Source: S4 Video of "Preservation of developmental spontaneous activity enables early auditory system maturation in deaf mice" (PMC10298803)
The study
The authors delete connexin 26 (gene Gjb2), a gap junction protein, from supporting cells of the mouse cochlear sensory epithelium (Tecta-Cre;Gjb2fl/fl, "Cx26 cKO") and examine activity in the cochlea, midbrain and auditory cortex. Gjb2 mutations are a common cause of human congenital deafness.

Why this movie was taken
It compares sound-evoked activity in the auditory cortex of awake, head-fixed P14 mice, just after ear canal opening. Neurons express the calcium sensor GCaMP6s (Snap25-T2A-GCaMP6s; brighter when calcium rises), imaged by widefield epifluorescence through a cranial window. Tones of 3, 12 and 48 kHz, amplitude-modulated, are played for 1 s at 100 dB SPL from a speaker near the left ear; the right cortex is imaged. Colours in the merged view are pseudocolours, probably one per tone; which is which is not stated. The caption says control (Gjb2fl/fl) top, cKO bottom, but the last frame shows two panels side by side, probably control left, cKO right (unconfirmed). The movie opens with a title card. Acquired at 10 Hz, played at 3 frames per second; no scale given.

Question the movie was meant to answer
Where and how strongly does auditory cortex respond to each tone in control and Cx26 cKO mice?

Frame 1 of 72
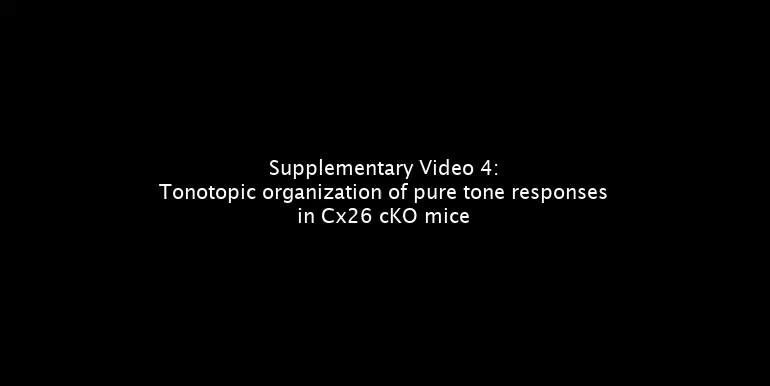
The auditory cortex of a two-week-old mouse has only just begun to hear airborne sound, and it receives that sound through a cochlea that sorts frequency by place: inner hair cells near the base respond to high tones, those near the apex to low tones. Spiral ganglion neurons carry this order to the brainstem, and the midbrain and thalamus relay it, mostly crossed, so a speaker at the left ear should chiefly drive the right cortex. In hearing mice, each tone typically excites separate patches in several cortical fields, forming tonotopic maps.

Supporting cells around the hair cells are normally coupled by gap junctions containing connexin 26. Deleting Gjb2 there leaves the cortical neurons' own genes intact, so any altered response should originate in the ear, either from poorer sound transduction now or from abnormal cochlear activity while the circuits were forming. The tones, given as 3, 12 and 48 kHz in the caption, probe low, middle and high cochlear places, and GCaMP6s reports the pooled calcium rise of active neurons, lagging and outlasting their spikes.

The frame is a title card naming tonotopic responses in Cx26 cKO mice; no cortex is visible yet, so neither resting activity nor any genotype difference can be judged.

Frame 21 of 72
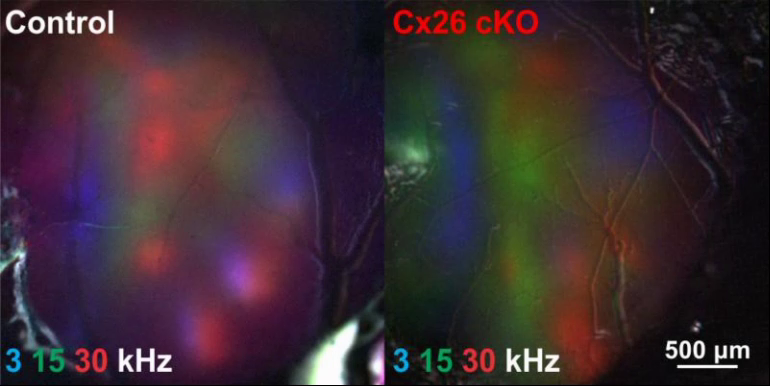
The auditory cortex of each animal is divided into territories responding to different tones, so the Cx26-deficient cochlea can still drive cortical neurons at this loud level and keep low, middle and high tones apart. The panels are labelled 3, 15 and 30 kHz, unlike the caption's 12 and 48, with control and cKO side by side. In each animal, a 3 kHz zone gives way to 15 kHz and then 30 kHz territory, and a second 3 kHz patch lies across the map, consistent with several tonotopic fields. The step from 3 to 30 kHz spans roughly 0.5 mm in the control and about 1 mm in the cKO, if the single scale bar applies to both.

The control's 30 kHz responses form several foci about 0.4 to 0.6 mm wide, and 3 and 30 kHz overlap in one patch. In the cKO, 15 kHz recruits a band about 0.5 mm wide and over 2 mm long beside more elongated 30 kHz areas, with weaker 15 kHz signal also on the far side of the 3 kHz zone.

The preserved order suggests that projections from cochlea to cortex were arranged without normal supporting-cell coupling. The long band could reflect increased central gain, less selective input or one animal's map, and unknown display scaling prevents comparison of strength.

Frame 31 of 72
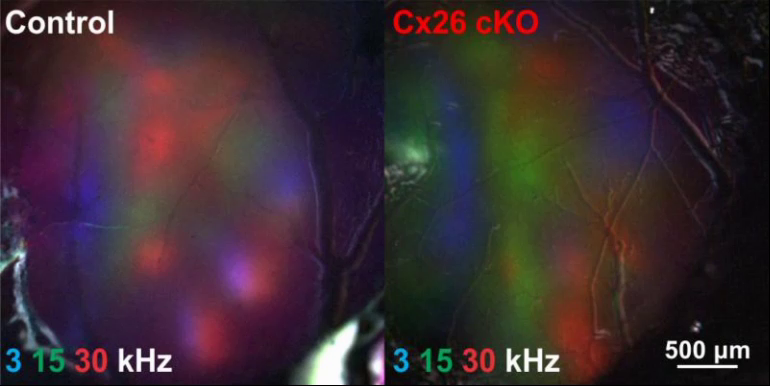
Neither cortex visibly changes over this interval: every tone-responsive patch keeps its position, extent and brightness in both animals. At the stated 10 Hz, ten frames would span about a second, long enough for a GCaMP6s response to a tone to rise or decay noticeably. This stillness therefore suggests a held summary map, probably built by overlaying responses to the three tones presented separately, rather than ongoing activity.

That changes how overlap reads. Where 3 and 30 kHz coincide in the control, the same small area of cortex probably responded on different presentations. Its neurons may be broadly tuned, or low- and high-frequency ends of neighbouring fields may meet there, blurred together by widefield light scatter. The map indicates where each tone drives cortex, but not when responses start, how long they last or how strongly the genotypes differ.

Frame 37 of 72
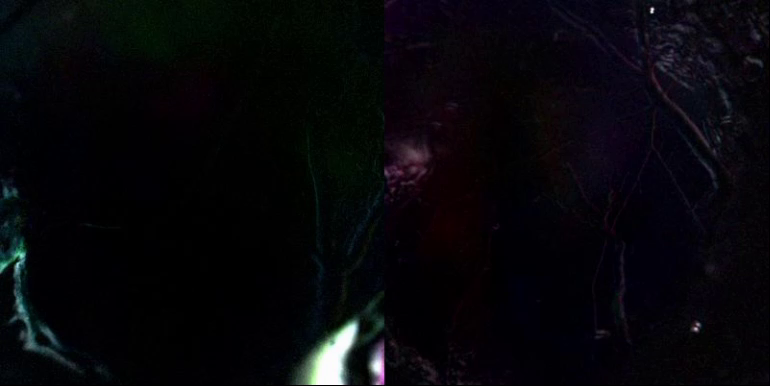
Both cortices now appear close to rest, probably just before a tone begins: the tone-specific patches and labels are gone, leaving almost no GCaMP6s signal above the display threshold. This is a cut to a new sequence rather than responses ending, because the patches stayed constant and then vanished together between one frame and the next, with none of the graded decay expected as neurons clear calcium. That strengthens the reading of the previous image as a held summary map.

Resting neurons still fluoresce, so such dark cortex suggests that baseline signal has been subtracted. If the tone coding still applies, part of the cKO's faint 30 kHz-trial signal lies over its 3 kHz territory, the wrong place for a 30 kHz response, while faint 3 kHz-trial signal already sits over its isolated 3 kHz patch. These are more likely spontaneous activity or fluctuations left after averaging, as are the control's weak, diffuse 15 kHz-trial signal and a fainter 30 kHz-trial spot beside the main 30 kHz zone. Neither genotype shows a clear evoked response yet.

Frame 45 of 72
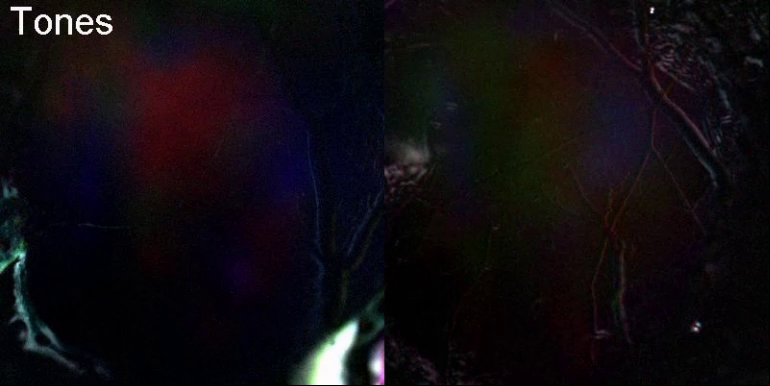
Auditory cortex now responds to sound in both animals. The tone label comes on at frame 42 and stays for the frames that follow. In the control, 30 kHz-trial signal begins to climb by frame 43, nominally 0.1 s later, at the margin of the main 30 kHz zone roughly 0.4 to 0.5 mm from its brightest core in the held map. By frame 45 the core and the flanking 3 kHz zones are rising too, while the patch shared by 3 and 30 kHz is only beginning and the 30 kHz focus at the map's edge barely responds.

The cKO shows a similar order. Its small 30 kHz focus near one end of the 15 kHz band and its isolated 3 kHz patch lead, and the far 30 kHz focus and adjoining end of the band lag. Recordings in mice find shorter latencies in the anterior auditory field than in primary cortex (PMC6610078), but spike latencies alone are unlikely to create frame-long lags. Stronger initial drive at the leading end, or slower build-up elsewhere, is more likely; camera readout could add a little.

The cKO's stray 30 kHz-trial signal persists up to the tone and dims only by about a third around its onset. Its 3 kHz patch was already faintly active, so that signal is not all evoked. Dimmer cKO responses here may simply be unfinished rises.

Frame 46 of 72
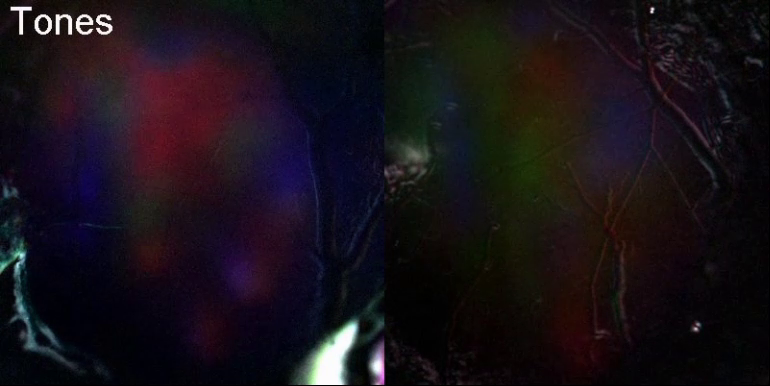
Cortical responses are still building in both animals, as expected if neurons keep firing during the tone and calcium accumulates faster than it is cleared. Over this one frame, nominally 0.1 s, the control response also extends to new territory: the smaller 30 kHz focus below the main zone and the 30 kHz half of the shared patch roughly triple, and the focus at the map's edge emerges, while the main zone continues to brighten. Recruitment thus proceeds from the main 30 kHz zone toward the cluster of small foci. The foci brighten in place, with no continuous front between them, so later thalamic drive or slower local build-up is more likely than a wave spreading through cortex.

Weak 15 kHz signal now emerges between the main 30 kHz zone and the 3 kHz zones on either side, filling in the middle of the gradient, and some 3 kHz signal appears within the 30 kHz zone. At 100 dB, a low tone's travelling wave can also excite the cochlear base, which could explain this; scattered light could too.

The cKO follows the same sequence. Its 15 kHz band brightens, with a focus midway along it, while the far 30 kHz focus doubles and the adjoining end of the band is only starting. Its earlier dimness was therefore partly an unfinished rise.

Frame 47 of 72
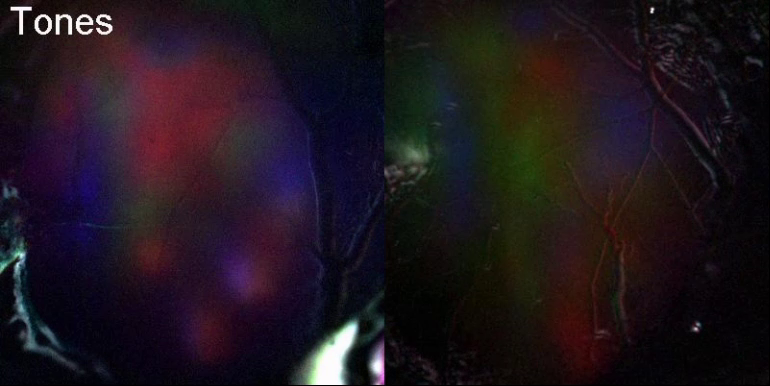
Calcium is still accumulating in both cortices. In the control, every 30 kHz focus brightens: the core of the main zone gains about a quarter over this nominal 0.1 s, while the smaller foci gain more in proportion because they started later. The patch shared by 3 and 30 kHz grows in both signals, and the focus at the map's edge nearly doubles. Only the margin of the main zone where the response first appeared is beginning to slow, which could reflect adaptation of neurons that began firing first. These smaller foci may belong to other auditory fields with slower or weaker input. The haze between foci could come from axons and dendrites active beyond each focus, or from scattered light.

The cKO keeps pace in proportion. The middle of its 15 kHz band rises by about 30%, its far 30 kHz focus by about half and its main 3 kHz zone by about a third, while the far end of the band is still starting. Its smaller steps in brightness therefore do not indicate an early plateau, and sustained cochlear drive is evidently reaching cortex in both animals.

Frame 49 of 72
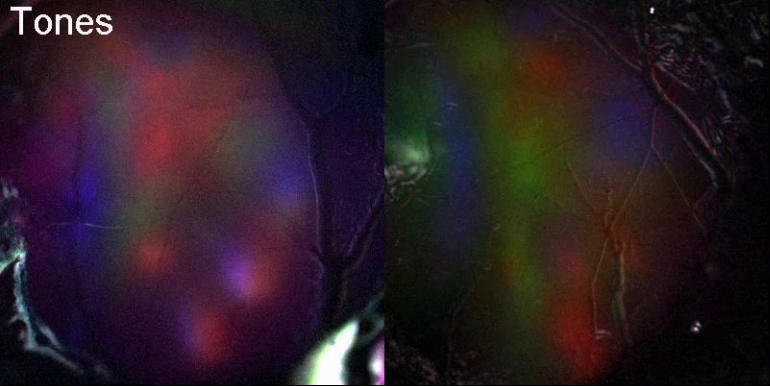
Both cortices are still accumulating calcium while the tone label stays on. The cKO's far 30 kHz focus gains more than half over this nominal 0.2 s, the adjoining part of its 15 kHz band nearly doubles, a second 30 kHz focus near the other end sharpens, and its 3 kHz zones firm up. The mutant cochlea is therefore still driving cortex, including at high frequency, well after onset.

In the control, the smaller foci grow fastest, with the shared patch and edge focus gaining 40 to 90%. The core of the main 30 kHz zone also keeps climbing by about a quarter, so its neurons have not obviously adapted; the margin that responded first rises less, about 15%.

The shared patch and the edge focus each show 3 kHz signal on one side and 30 kHz on the other, in the same order and with peaks only about 0.1 to 0.15 mm apart, and 15 kHz signal in both patches. This favours compressed frequency gradients blurred together over broadly tuned neurons alone. The haze also spreads past the large vessel on both 3 and 30 kHz trials, probably reflecting scattered light or weak, widespread activity.

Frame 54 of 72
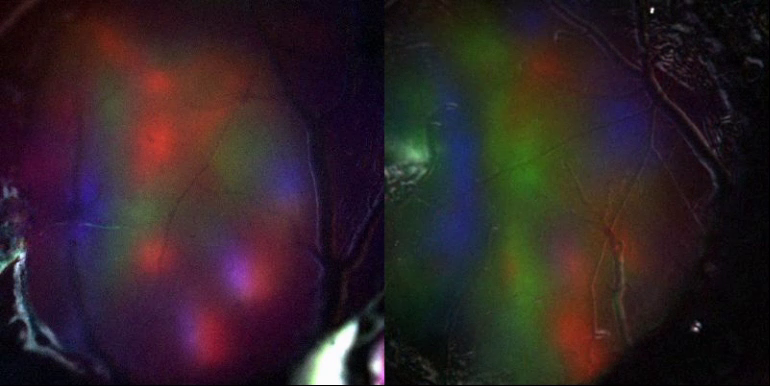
Responses approach their peak and outlast the tone: its label goes off after frame 52, 11 frames after it came on, matching the 1 s tone, yet both cortices stay bright two frames later. GCaMP6s releases calcium slowly, so this lingering signal does not show that neurons are still firing; offset responses could also contribute.

In the control, the core of the main 30 kHz zone climbs by another quarter and resolves from its surroundings, the smaller foci level off near the tone's end, and 15 kHz signal beside the 3 kHz zone becomes clearer. Meanwhile diffuse 3 kHz-trial signal over the 30 kHz zone falls by a fifth or more from frame 49, while 3 kHz-trial background around the small foci is still increasing. A uniform arousal signal would not change in opposite directions, so the early-responding half of the map probably has a briefer response to 3 kHz. Rising blood volume over the most active cortex could also dim it.

In the cKO, the far end of the 15 kHz band gains most, the 3 kHz zones strengthen, and 15 kHz signal grows beyond the main 3 kHz zone. Its far 30 kHz focus gains about a third before steadying. Cochlear drive evidently lasted through much of the tone.

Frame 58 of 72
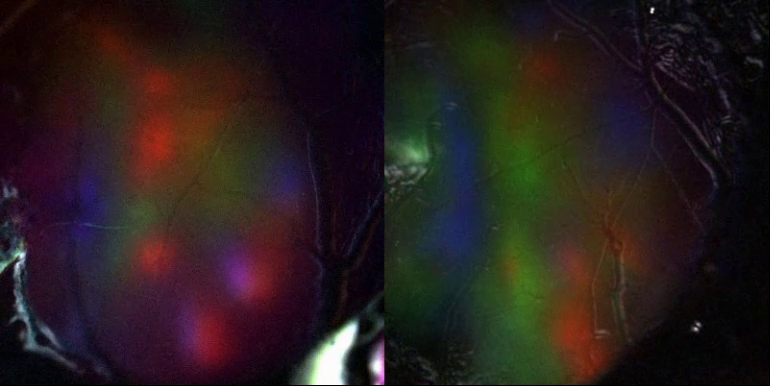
Most of both maps is now recovering. Over this nominal 0.4 s, GCaMP6s signal declines gradually within the same territories, as expected when firing falls and neurons pump calcium out while the sensor slowly releases it. Unlike the abrupt disappearance of the summary map, this graded fall is real decay.

The end that responded first also falls first. In the control, diffuse 3 kHz-trial signal over the 30 kHz zone halves, the 3 kHz patches lose about a quarter to a third and the mixed 15 kHz territory about a third, while the 30 kHz core loses less than a fifth and the lower foci about a tenth. These may have accumulated more calcium or kept firing longer.

In the cKO, the isolated 3 kHz patch fades by a third and the middle of the 15 kHz band by about a seventh. The far 30 kHz focus scarcely changes, and the far end of the band actually keeps brightening, as does 15 kHz signal beyond the main 3 kHz zone. Continued firing, an offset response or a slow local calcium rise could explain growth after the tone, but it is a smooth continuation rather than a separate second rise.

The tissue stays in register, so movement does not explain the dimming; blood-volume change may contribute.

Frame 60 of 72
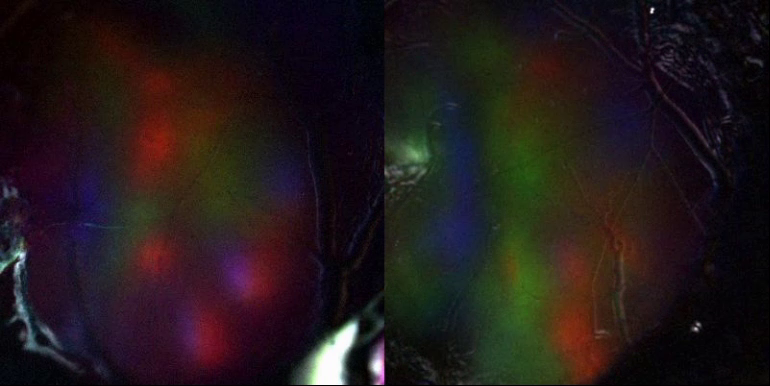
Both cortices continue to recover, now including the slow end of the cKO's 15 kHz band, which has stopped rising. Over a nominal 0.2 s, the control's main 30 kHz zone loses nearly a fifth of its signal and contracts toward its core, while the smaller focus beside it fades into the surroundings. Contraction need not mean that the edges fall silent first: if calcium clears at a similar fractional rate everywhere, the weaker margins reach the display threshold sooner.

Between the control's 30 and 15 kHz territories, 30 kHz-trial and 15 kHz-trial signal mostly fall by similar fractions, about a quarter. Shared clearance kinetics in one patch of cortex would do this, so there is no sign here that one tone's response outlasts the other.

The cKO declines more subtly: its isolated 3 kHz patch and the 30 kHz focus near the leading end of the band weaken by about 15%, as does the middle of the band, while the far end of the band and the far 30 kHz focus remain clearest. Neither cortex shows a second rise after the tone, so no strong, late offset response is evident, though an early one could be hidden beneath residual calcium.

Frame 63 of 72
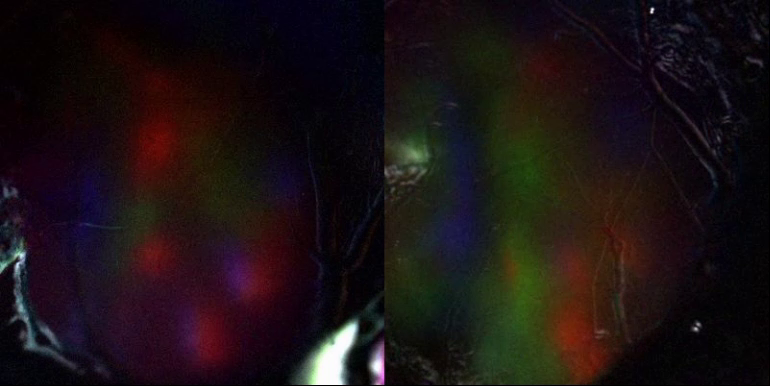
Neurons in both cortices continue to clear calcium. Over a nominal 0.3 s, the control's broad mixed 15 and 30 kHz territory, already declining, fades strongly in both components, with its 15 kHz signal more than halving. The small 15 kHz patch near one 3 kHz zone and the compact 30 kHz cores persist. The surviving cores probably began with more calcium, though local lingering firing is possible. Weak 3 and 30 kHz-trial haze remains around the lower foci, the end of the map that rose and fell last; slow calcium clearance or scattered light could sustain it.

In the cKO, the 15 kHz band and both 3 kHz zones dim gradually, while the far 30 kHz focus stays relatively clear. About 1.1 s after the tone label went off, it keeps some 85% of its peak displayed signal, against about half in the control's main 30 kHz core and two thirds in its edge focus. The cKO thus decays more slowly in this pair. Because the deletion spares cortical neurons, altered calcium pumping is an unlikely cause; longer firing, different blood-volume changes or unequal display floors could explain it, and one animal per genotype cannot establish an effect.

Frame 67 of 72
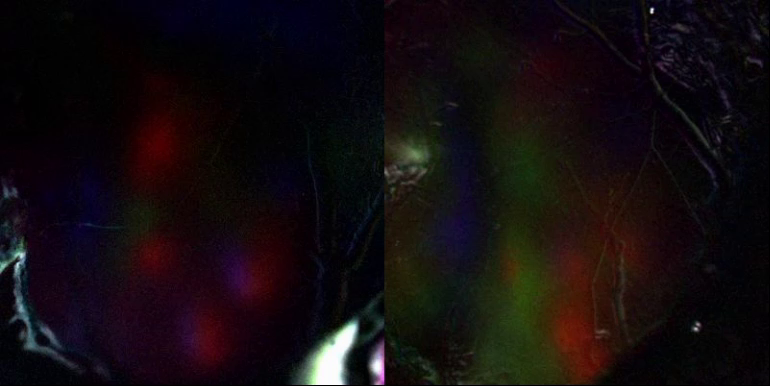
Both cortices are still clearing calcium, about 1.5 s after the tone label went off, and the decay is exposing the strongest parts of each map. In the control, the broad mixed 15 and 30 kHz territory almost disappears and the neighbouring 3 kHz patch loses nearly half its signal, while the 30 kHz core loses a little over a quarter and the small 15 kHz patch remains faintly. Since the tone, the mixed territory has fallen in almost direct proportion to the core until it reached the display threshold. One shared clearance rate with a threshold, or a uniform blood-volume dip, therefore suffices there, and longer firing in the core is not required. The lower foci do lag this common decline, so later or longer firing remains possible in them.

In the cKO, the 15 kHz band loses proportionally most in the half that responded first, leaving a stronger segment beside the far 30 kHz focus. The isolated 3 kHz patch nearly vanishes, while the main 3 kHz zone shrinks toward its brightest part. The band therefore probably contains unequal hot spots with different time courses rather than one uniform response. No focus shifts position or reignites, so the residual signal still outlines the tone-evoked map.

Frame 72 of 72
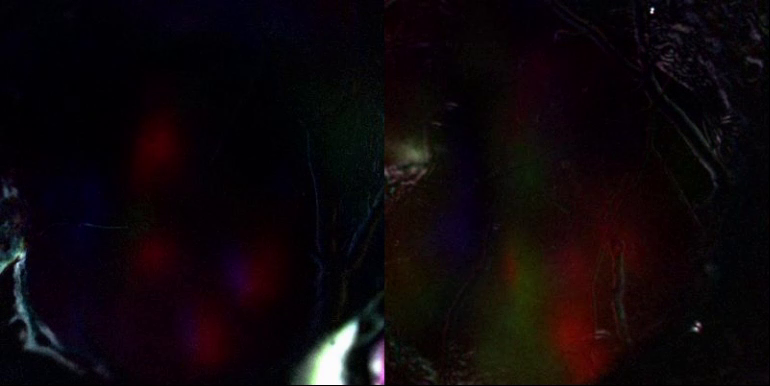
Calcium clearance continues in both cortices, and neither has returned to rest by the movie's end, about 2 s after the tone label went off. In the control, the small 15 kHz patch nearly disappears and the 30 kHz cores now dim clearly in place. Firing in those cores therefore need not have lasted long; slow clearance from a higher starting calcium level could suffice.

In the cKO, the 15 kHz band and 3 kHz zone fade more than 30 kHz-trial signal, so the small 30 kHz focus beside the band stands out and the far focus remains strongest. Some cKO vessels lose contrast while another emerges near the 3 kHz zone, so changing blood volume or slight movement could distort this late decay.

Overall, cortex in both animals responds to all three loud tones in ordered territories, more diffusely in this cKO. Amplitude and tuning differences need quantified responses from more animals.

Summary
The cochlea separates frequencies by place, and crossed brainstem, midbrain and thalamic pathways carry that order to auditory cortex. Cx26 is deleted from cochlear supporting cells, so cortical differences should originate in the ear or in circuits its activity shaped. A held map, seen in frames 21–36, shows 3, 15 and 30 kHz territories in both animals. A cut then leads to near-resting cortex at frame 37. The tone label is on from frame 42 to 52, and GCaMP6s signal starts rising within a frame or two. In both animals it appears first at one end of the map and reaches the other about 0.2 s or more later (frames 43–49); foci then brighten in place as calcium accumulates, the control's 30 kHz core until about frame 55. Recovery follows a similar order: early-responding cortex fades by frame 58, while the far end of the cKO's 15 kHz band is still rising. Residual signal remains about 2 s after the tone at frame 72.

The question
The movie answers where clearly for these two animals, but how strongly only partly. Labels give 15 and 30 kHz rather than the stated 12 and 48. Frames 21 and 49 show ordered territories in both genotypes, with 3 kHz zones on opposite sides of the map. The control has several compact 30 kHz foci and weaker, mixed 15 kHz territory; the cKO has a 15 kHz band over 2 mm long, elongated 30 kHz areas beside it and two 3 kHz zones. At peak, displayed signal averaged over cortex is lower in the cKO for 3 and 30 kHz and higher for 15 kHz, so no general rise in gain is evident at P14. In the study's P21 pair, cKO cortex looks far brighter for all three tones. Display scaling is unknown and one animal per genotype is shown, so amplitude and tuning width remain unresolved.

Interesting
1. In two control patches, 3 and 30 kHz peaks lie about 0.1–0.15 mm apart in the same order (frames 49, 60). Small fields with compressed frequency gradients could explain this; broad tuning or scatter could contribute, since widefield signal can spread over millimetres (PMC7647397). Confidence is moderate. Two-photon imaging with more tones would show single-neuron tuning.

2. Response timing is ordered across the map: the end that rises first also decays first, in both genotypes here and broadly in the P21 pair. Faster, more transient firing in one field could contribute, as in the anterior auditory field compared with primary cortex (PMC6610078), but its latency advantage alone is unlikely to give lags this long. Blood-volume change or camera readout may add. Confidence is moderate that the order exists, low for its cause. Electrical recordings along this axis with haemodynamic correction would test it.

3. The cKO's 15 kHz band is long and its 30 kHz signal decays slowly: about 85% remains in the far focus at frame 63, against half in the control's core. Raised central gain, longer firing, individual map variation or display floors could explain this. Confidence is low for a genotype effect, and the P21 pair shows no consistent slowing. Tones across levels in many animals, with auditory nerve thresholds and unclipped fluorescence, could separate these.

